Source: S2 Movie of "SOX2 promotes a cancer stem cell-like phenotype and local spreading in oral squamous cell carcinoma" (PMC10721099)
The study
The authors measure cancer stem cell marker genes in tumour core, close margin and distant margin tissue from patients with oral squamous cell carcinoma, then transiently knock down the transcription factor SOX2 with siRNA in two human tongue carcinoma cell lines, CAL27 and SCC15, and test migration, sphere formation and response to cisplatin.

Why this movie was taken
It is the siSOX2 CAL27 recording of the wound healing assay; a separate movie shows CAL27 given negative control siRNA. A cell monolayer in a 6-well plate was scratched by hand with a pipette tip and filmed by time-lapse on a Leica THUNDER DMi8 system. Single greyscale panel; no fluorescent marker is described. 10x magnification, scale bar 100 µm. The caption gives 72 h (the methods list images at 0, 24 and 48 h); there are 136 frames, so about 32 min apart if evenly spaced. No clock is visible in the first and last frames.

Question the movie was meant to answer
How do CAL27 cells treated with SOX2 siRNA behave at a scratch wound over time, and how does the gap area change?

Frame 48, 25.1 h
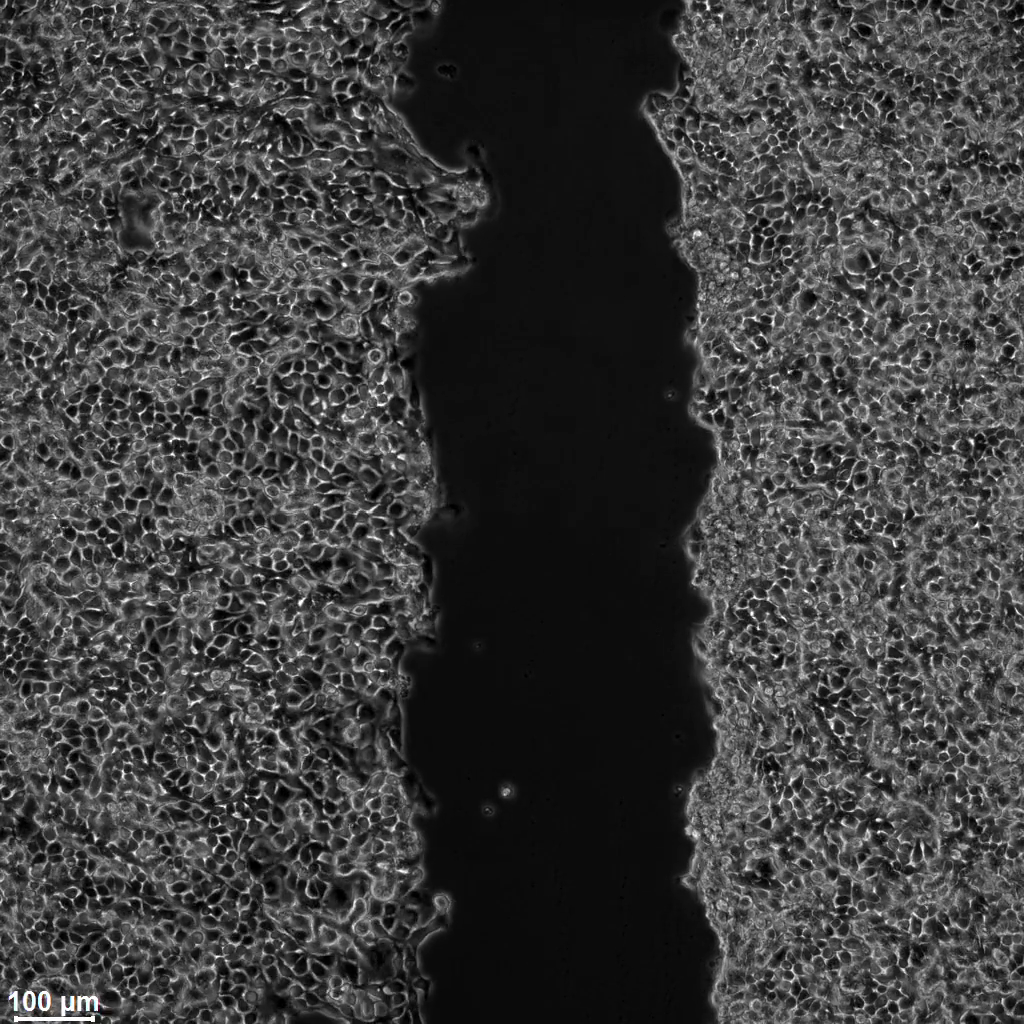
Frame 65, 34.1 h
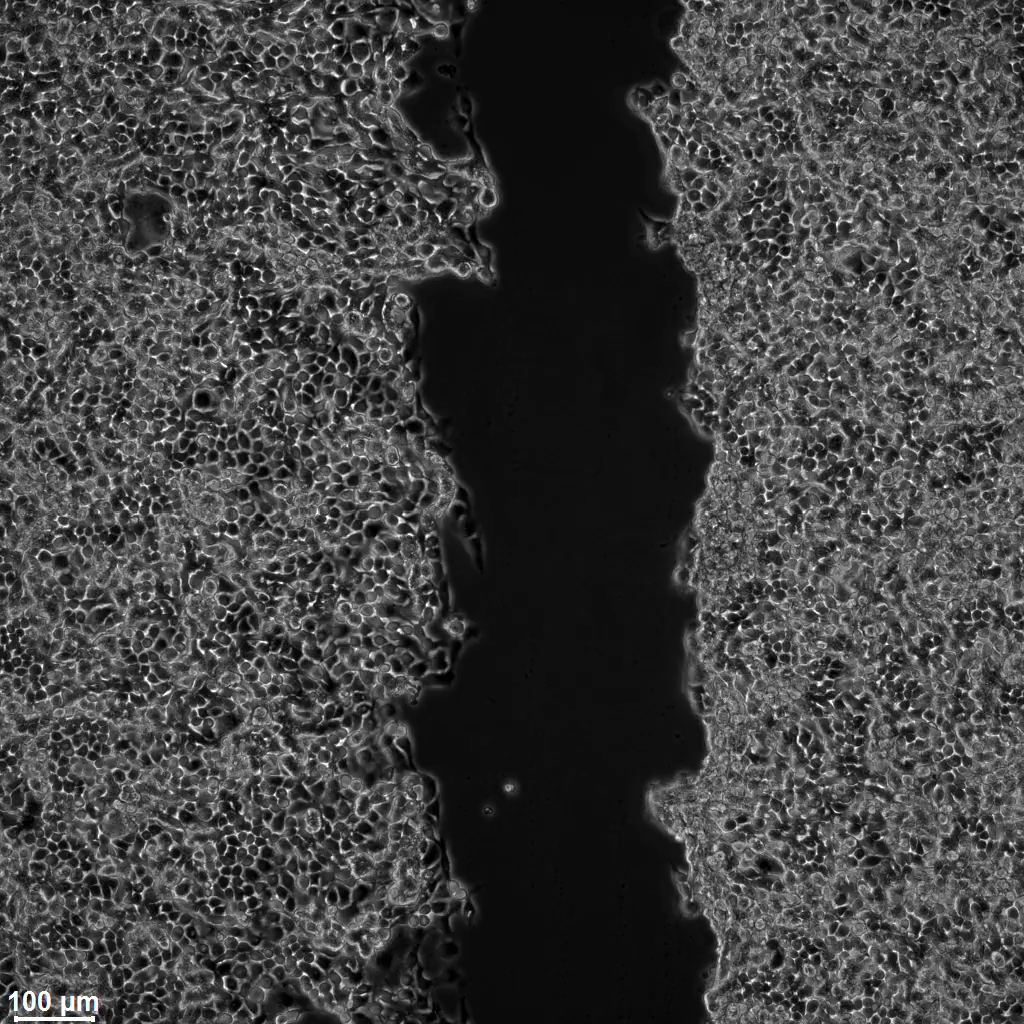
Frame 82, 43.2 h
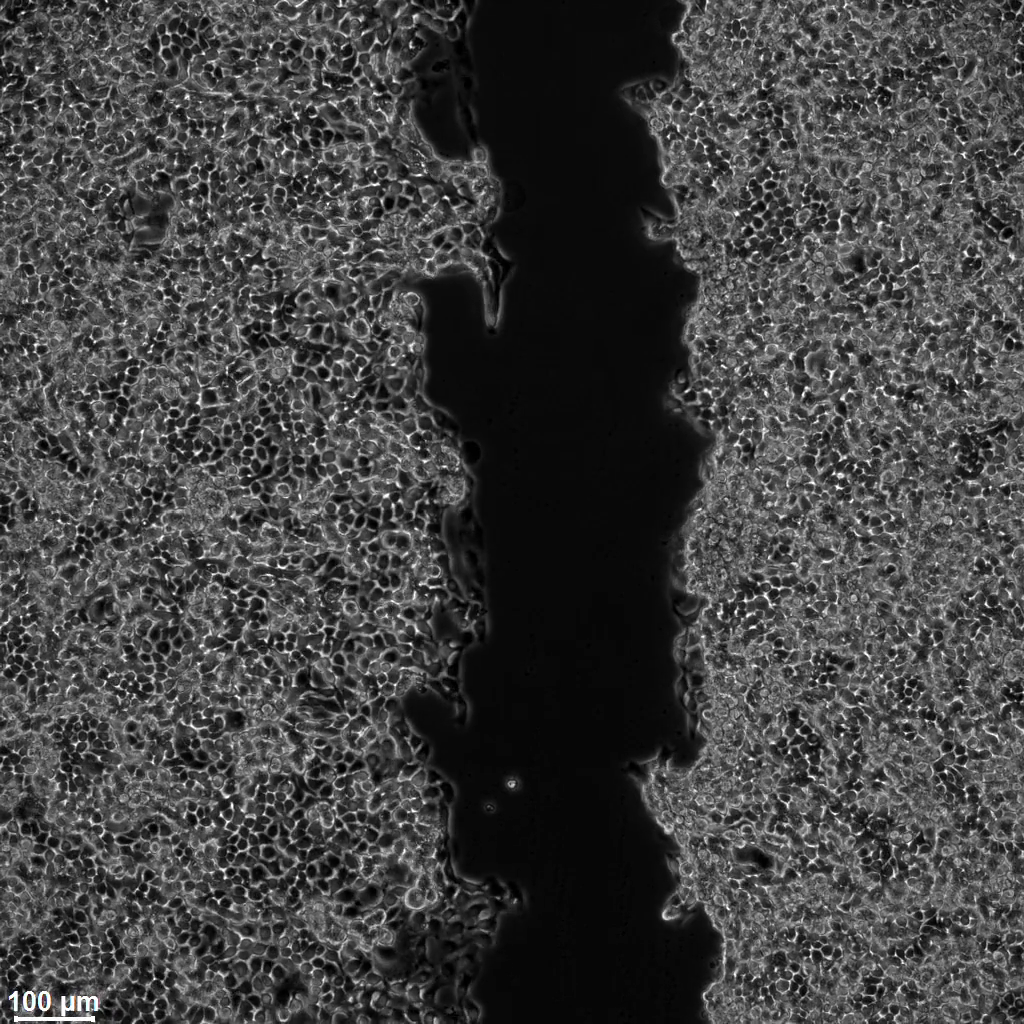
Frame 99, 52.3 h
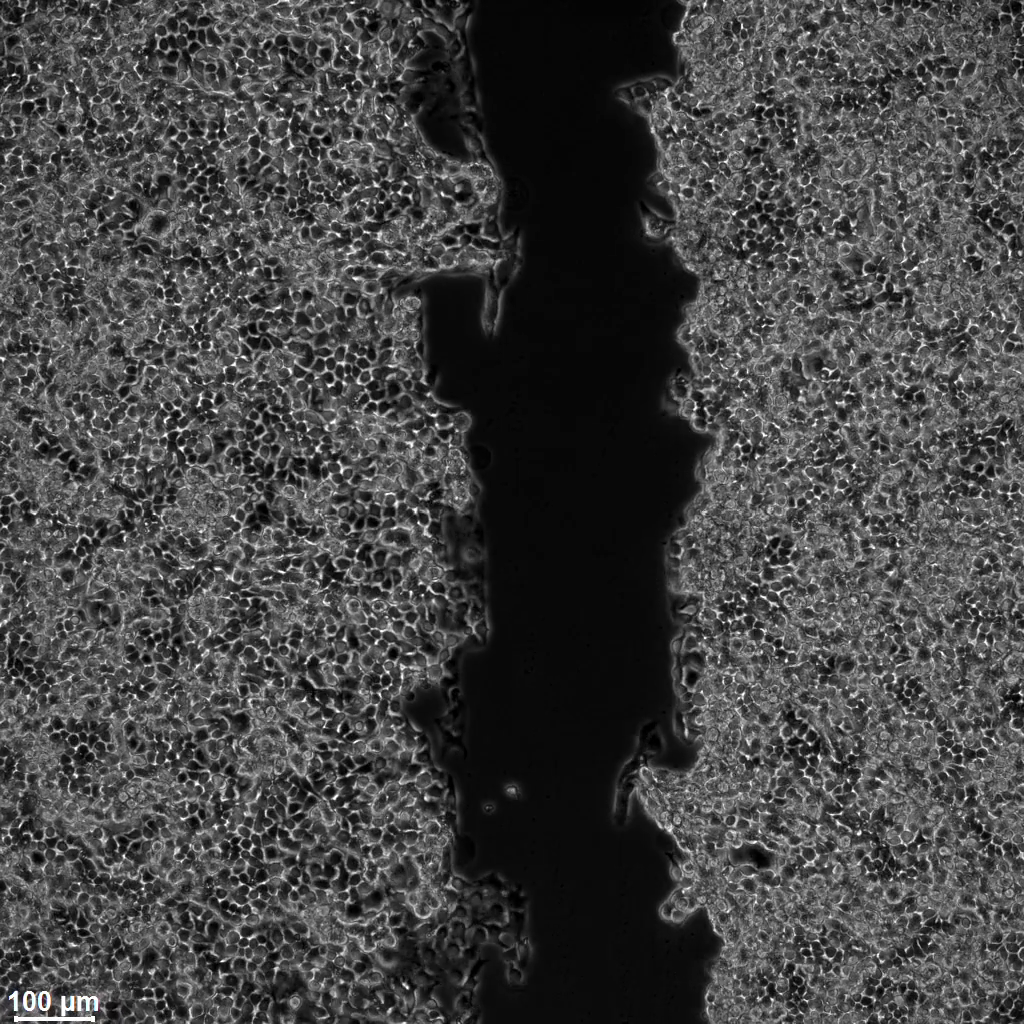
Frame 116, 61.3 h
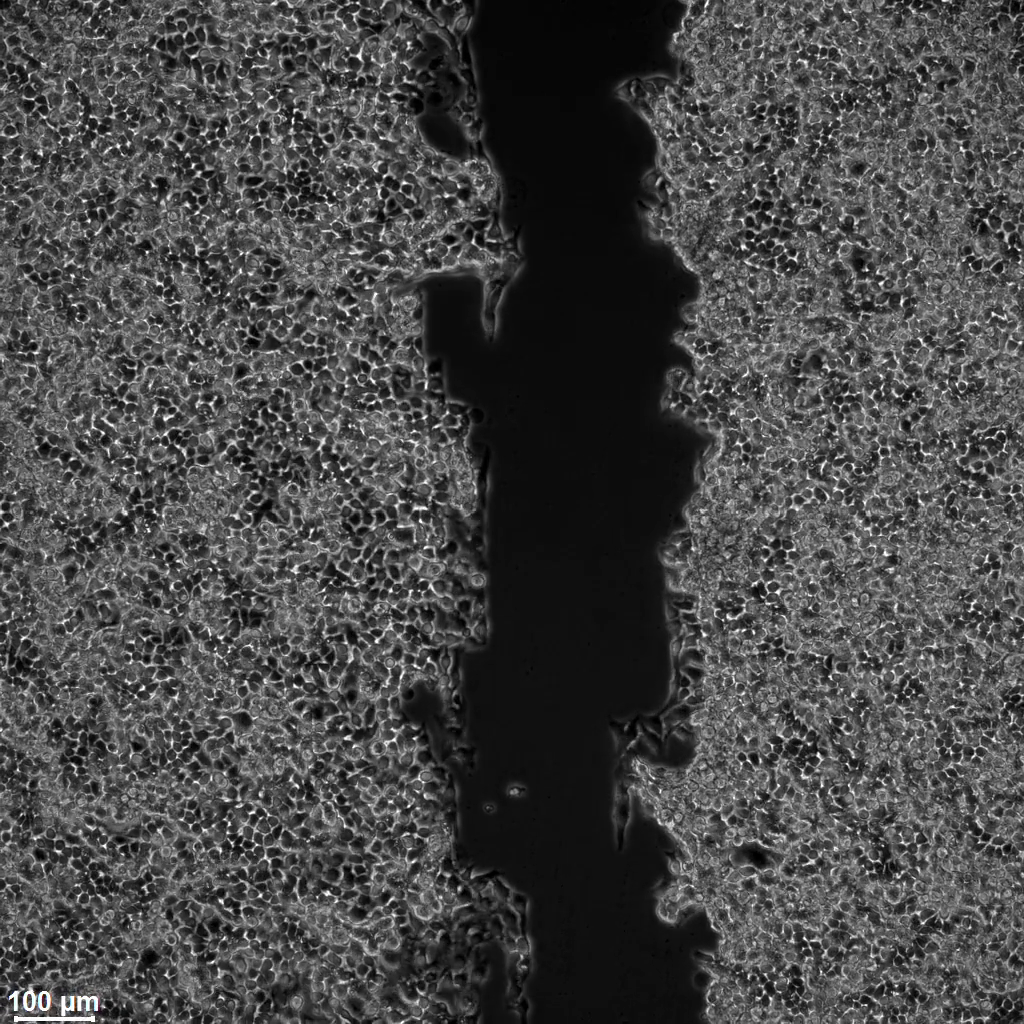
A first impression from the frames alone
Separate leaders stop near one common line parallel to the scratch. Seen: the finger tip slows from about 25 h. The upper strand and the mid-margin row reach nearly the same distance across the gap at about 37 h. All then stay there to 72 h, and new processes run along this line rather than over it. Groups that started independently and arrived at different times would not be expected to halt at the same place if each simply ran out of traction. Inference: the substrate may carry a boundary there, such as a scraped track, plastic ridge or edge of stripped matrix, which would make part of the plateau a scratch artefact rather than a SOX2 effect. The lower lobe extends somewhat beyond the line, so any barrier is leaky or incomplete.

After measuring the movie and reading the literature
Wound edge halts at several places, not one
In this one scratch-wound movie the faster cell margin nearly stops, but only 7 of 25 stretches of it end on the proposed common line and 10 go beyond it, so one shared barrier is unlikely, although local marks along the scratch could still matter.

Tests that could not be run come first: dish imaging after cell removal, matrix staining and insert-made gaps. With one CAL27 siSOX2 movie, no cause can be assigned.

The first reader saw separate leading groups of cells rest on one line parallel to the scratch. Two groups do: the upper strand and the mid-margin lie 7 px apart at about 37 h and 11 px apart near the end, and the mid-margin finishes as a straight edge about 260 µm long. Drift is excluded.

The rest of the margin does not follow. Of 25 blocks, 7 end within 8 px of that line, 10 pass it and 8 fall short. Final positions span about 86 µm without the notch. The share of rows on any one line falls from 0.60 to 0.31-0.40, whereas an imposed barrier in the same data raises it to 0.80. Pairs of stretches as close as these two arise in 22% of random draws. The upper two thirds do tighten (SD 27.6 to 18 px), which counts for a partial local limit.

Why the margin stops is mixed. For timing, 22 of 25 blocks slow after frame 87, as do 19 of 25 on the opposite margin. Against it, blocks stop at frames from 51 to 130, and in frames 61-85 those behind x=470 move about 2.3 px/h while those further forward move 0.35-0.70. Yet a slower front half also appears here early, before the line, and on one margin each of CAL27 control and SCC15 siSOX2 late on. So slowing with distance is neither unique to this margin nor tied to one place.

The dish carries rows of fixed specks along the scratch, here and in CAL27 control. Two edges, picked by eye, lie near such rows. Specks near the final edge are about twice the mean for a shifted edge, but 9.5% of shifts do as well; the control shows no enrichment, no row is seen where the mid-margin stops, and cells cover rows elsewhere. Whether specks are grooves or residue is unknown.

The paper plots the plateau as gap area (Fig 4B) but does not discuss edge shape in the passages read. The nearest paper opened found grooves parallel to pipette scratches and judged them no impediment.

Verdict: two groups coincide on an uneven, slowing margin. One shared line is rejected; local tracks stay possible and unproven.

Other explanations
1. One barrier line, about 7%. For: strand and mid meet, straight edge, blocks slow past x=470. Against: 7 of 25 blocks end on it, 10 pass it; no speck row seen at x=490-500, y=480-620.
2. Several local tracks from the pipette tip that guide or delay cells, about 25%. For: fixed speck rows run along the scratch at x about 510-525, 533-540, 565 and 625; 25% of speck pairs lie within 10 degrees of the scratch against 11% for random; lobe edge and one right-hand process lie near such rows, 2 cases picked by eye; 31 dark speck pixels near the final left edge against a mean of 14.7 for the edge shifted along the scratch, reached or passed by 9.5% of shifts, so suggestive and not significant. Against: speck density just ahead of the edge (1.7 per thousand px) is inside the 0-2.3 range at other distances, and CAL27 control shows no enrichment; cells cover speck rows elsewhere in both CAL27 movies; edge orientation shows no late excess over other movies' early values. Specks may be residue, not grooves.
3. Edge tension or rear rows catching up, about 8% as the main cause; may add to straightness. No actin data; a check shows catch-up is common but not general.
4. Drift, splicing or segmentation, under 3%.

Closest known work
Nearest, opened: PMC6718675. AFM shows pipette scratches leave grooves parallel to the scratch (160 nm relief against 40 nm unscratched), judged no impediment to migration. Same: pipette scratch, marks along it. Different: no link between a mark and the place where a front rests. What would be left as new is only that link, and it is not shown here.
PMC4309897 (opened): keratinocyte sheets closing non-adherent circular gaps by actin cables; different geometry and made patterns.
PMC6587234 (opened): insert against pipette protocol; passages read did not report arrest lines.
PMC12731330 (abstract only): lists matrix damage as a limit of scratch assays. PMC2995739 (abstract only): contact guidance on nanogrooves.

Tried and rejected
My earlier reading that the whole margin slows at one time was too strong: block stop frames span 51-130, so it was narrowed and its probability lowered. Registration on one bright bead failed because the bead moves; speck matching replaced it. Bulk segmentation gave no output; rerun per movie. Tilting the line along the speck rows did not reduce the spread. Late block speeds for CAL27 control came out undefined as its gap merged, so control was compared only before frame 86. Its overall late slowing in a check is affected by merging and is not used. Straight runs in closing gaps were not used.

